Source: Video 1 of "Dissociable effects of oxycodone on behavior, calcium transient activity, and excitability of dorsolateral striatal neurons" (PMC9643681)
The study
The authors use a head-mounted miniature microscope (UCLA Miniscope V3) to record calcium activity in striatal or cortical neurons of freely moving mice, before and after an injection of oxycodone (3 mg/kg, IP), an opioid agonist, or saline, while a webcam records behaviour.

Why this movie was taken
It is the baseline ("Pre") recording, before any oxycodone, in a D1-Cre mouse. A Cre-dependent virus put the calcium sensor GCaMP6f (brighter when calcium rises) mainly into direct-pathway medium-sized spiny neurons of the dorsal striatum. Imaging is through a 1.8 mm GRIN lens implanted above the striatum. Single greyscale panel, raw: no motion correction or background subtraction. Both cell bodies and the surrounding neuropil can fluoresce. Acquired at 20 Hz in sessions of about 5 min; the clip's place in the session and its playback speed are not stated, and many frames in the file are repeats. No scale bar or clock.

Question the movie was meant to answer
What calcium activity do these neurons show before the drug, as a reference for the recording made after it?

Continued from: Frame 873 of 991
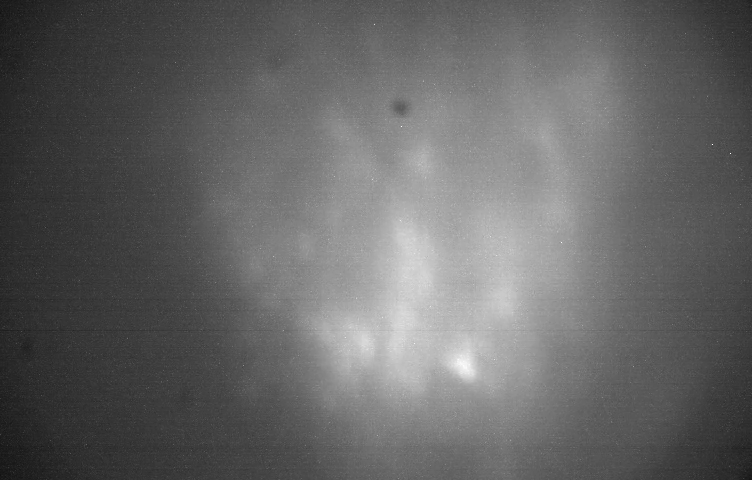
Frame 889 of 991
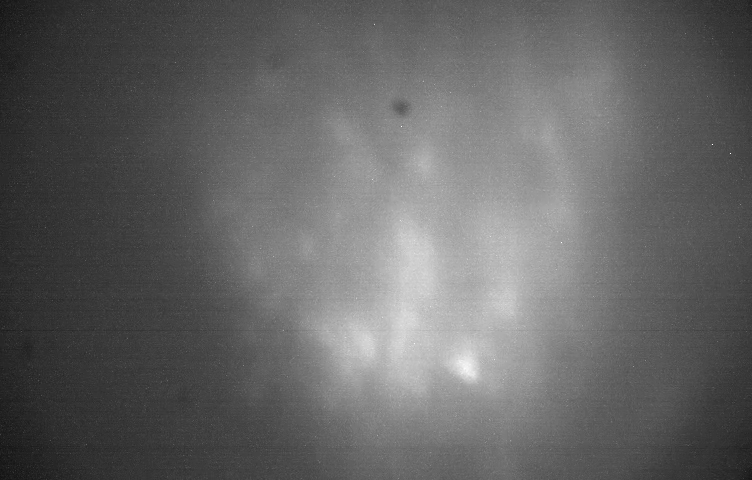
The direct-pathway neurons stay quiet, with no cell or patch of neuropil showing a calcium rise that stands apart from its surroundings. The source near the brightest soma, on the side away from the band, does not flare again and its halo does not return. It has fired only now and then through the clip, with long silences between brief rises, which fits a cell driven by occasional convergent input rather than one locked into repeated bursting. The band, the cells across it and the brightest soma also keep close to their earlier intensity.

The striatal tissue does shift slightly as a whole while the specks on the optics stay fixed, and the distant streak softens a little, as in earlier displacements. A small movement of the brain against the lens explains this better than calcium falling in one cell. Probably excitatory drive remains too weak or scattered to recruit a visible group, though isolated spikes could be lost in the haze.

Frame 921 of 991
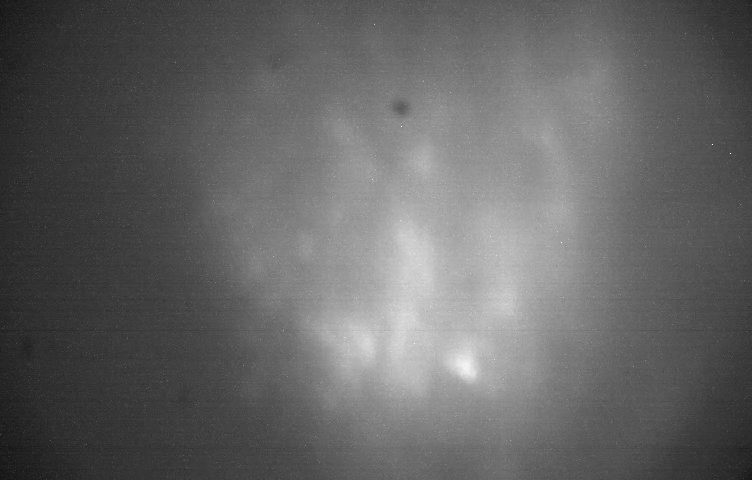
The direct-pathway neurons remain quiet, and none shows a calcium rise that stands apart from its neighbours. The band, the cells across it and the distant streak hold close to their earlier intensity. The source near the brightest soma, on the side away from the band, softens slightly without flaring again. Its last transient ended long before, so the slight shift of the tissue is the likelier cause.

Excitatory input is probably still too weak or poorly synchronised to lift a visible group from its hyperpolarized state, although isolated spikes could be hidden in the neuropil glow. The brightest soma again keeps its signal while no other cell is visibly active. This fits strong GCaMP6f expression, a favourable focal position or chronically raised calcium, and intensity alone cannot separate these. For the baseline, such pauses between local events matter as much as the events themselves.

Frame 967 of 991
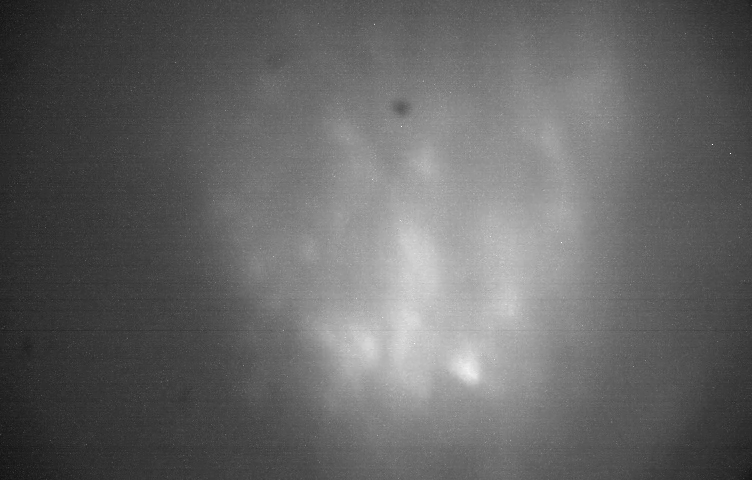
The direct-pathway neurons stay quiet as the clip nears its end, and no cell body or patch of neuropil shows a distinct calcium rise. The source near the brightest soma, on the side away from the band, does not flare again. A small spot in the band, toward its end nearest the brightest soma, stands out slightly more. That could be slight calcium entry in a cell that joined the earlier shared burst, but the change is too weak to separate from focus.

The striatal tissue holds nearly still, then shifts slightly as a whole at the end while the optical specks stay fixed. The brightest soma's core softens with that shift, so a small tilt or focal change explains it better than falling calcium. If the mouse moved, it recruited no visible group here. Excitatory drive probably remains below what these hyperpolarized cells need to fire together, though isolated spikes could be hidden in the haze.

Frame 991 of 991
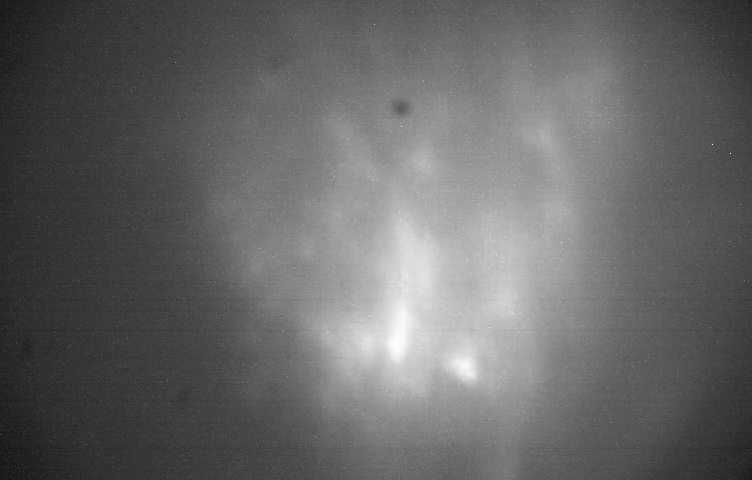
A direct-pathway neuron in the band fires strongly just as the clip ends. The band stays quiet until the last few frames, when an elongated core at its near end flares abruptly and a thinner glow extends along the band, perhaps its dendrites or co-active neuropil. The place and shape match the narrow streak that fired at 425, 453 and 461, so the same cell is probably recruited again. The sharp source of the shared burst at 687 lay farther toward the tip of the band and hardly changes now. The cells across the band gain only a little diffuse light, which suggests narrower excitatory drive than in that burst.

Just before this, at 985 to 987, the lower part of the long strand from the field edge lights again and is already fading. Its repeated, strand-shaped rise favours calcium in a bundle of processes over a focal change. This time the rise does not reach the marginal neuron clearly, so the two need not act together. The tissue shifts slightly with the band's flare but hardly explains so strong a local gain. No decay of that flare is seen.

Before oxycodone, then, this clip shows mostly quiet neurons, punctuated by small, local, staggered transients and two wider shared bursts, while the brightest soma stays persistently bright.

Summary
Direct-pathway spiny neurons rest strongly hyperpolarized and fire when cortical and thalamic glutamate converges. In other work, dopamine at D1 receptors promotes this firing, and the cells' GABAergic output helps release movement. Here GCaMP6f reports their calcium, blurred by neuropil and out-of-focus cells.

Small, single-site transients are scattered through most of the clip (for example 59, 129, 273, 299, 331, 541, 635, 720, 831), most of them halving within about four to eight frames. Wider activity stands above them. The cluster, the band's near end and tissue beside the brightest soma rose together near 97. A marginal group fired at 197. Another marginal neuron climbed from about 371 to 397 and faded through 615; a long strand flared beside it at 397–399 and partly again at 987. Two band sources fired at 425, and the near one again at 453 and 461. The strongest shared burst peaked at 687 and had recovered by 787. After 831, quiet lasted until the near band source flared at 991.

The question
The movie answers this partly. Before the drug, most visible neurons are quiet at any moment, with brief, local, staggered transients, some recurring at one site, and two wider shared bursts (95–97, 681–689). Quiet stretches (1–45, 845–967) belong to the baseline too.

It gives no dependable event rate, amplitude or duration. Playback speed is unknown, frames repeat, clipping hides peaks, and uncorrected movement and neuropil glow mix with calcium signals. Many events add only 4–15% to the haze, so more were surely missed. The field also dims by about 4%, perhaps from bleaching. One short clip from one mouse, without behaviour, cannot show what is typical, and nothing here shows oxycodone's effect.

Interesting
1. The brightest soma stays bright while its neighbours rise and fall. It could express excess GCaMP6f, hold chronically raised calcium because it is unhealthy, or lie in best focus. In the companion recording of the same field after the drug, the spot near its place stands out by about a third less, while three weaker sources keep their contrast; fixed high expression alone would not predict that. I am confident of the persistence, not the cause, since the spot's position also differs. A calcium-insensitive fluorophore, focal stacks and histology could separate these.

2. Probably the same near-band neuron fires at 425, 453, 461 and 991, with different partners: the far band spot at 425, a site beyond the cluster at 461, almost none at 991. A different, sharper source near the tip dominates at 687. Membership of co-active groups may vary with input. My confidence is moderate, because light overlaps. Motion-corrected source extraction over whole sessions, aligned to behaviour, would test it.

3. One marginal neuron builds and fades slowly (371–615), whereas other transients collapse within a few frames. Sustained firing, slower calcium clearance or stronger indicator buffering could explain this. My confidence is high that the time courses differ and low on the cause. Original timestamps, deconvolution, and paired patch recording and imaging in slices could distinguish them.

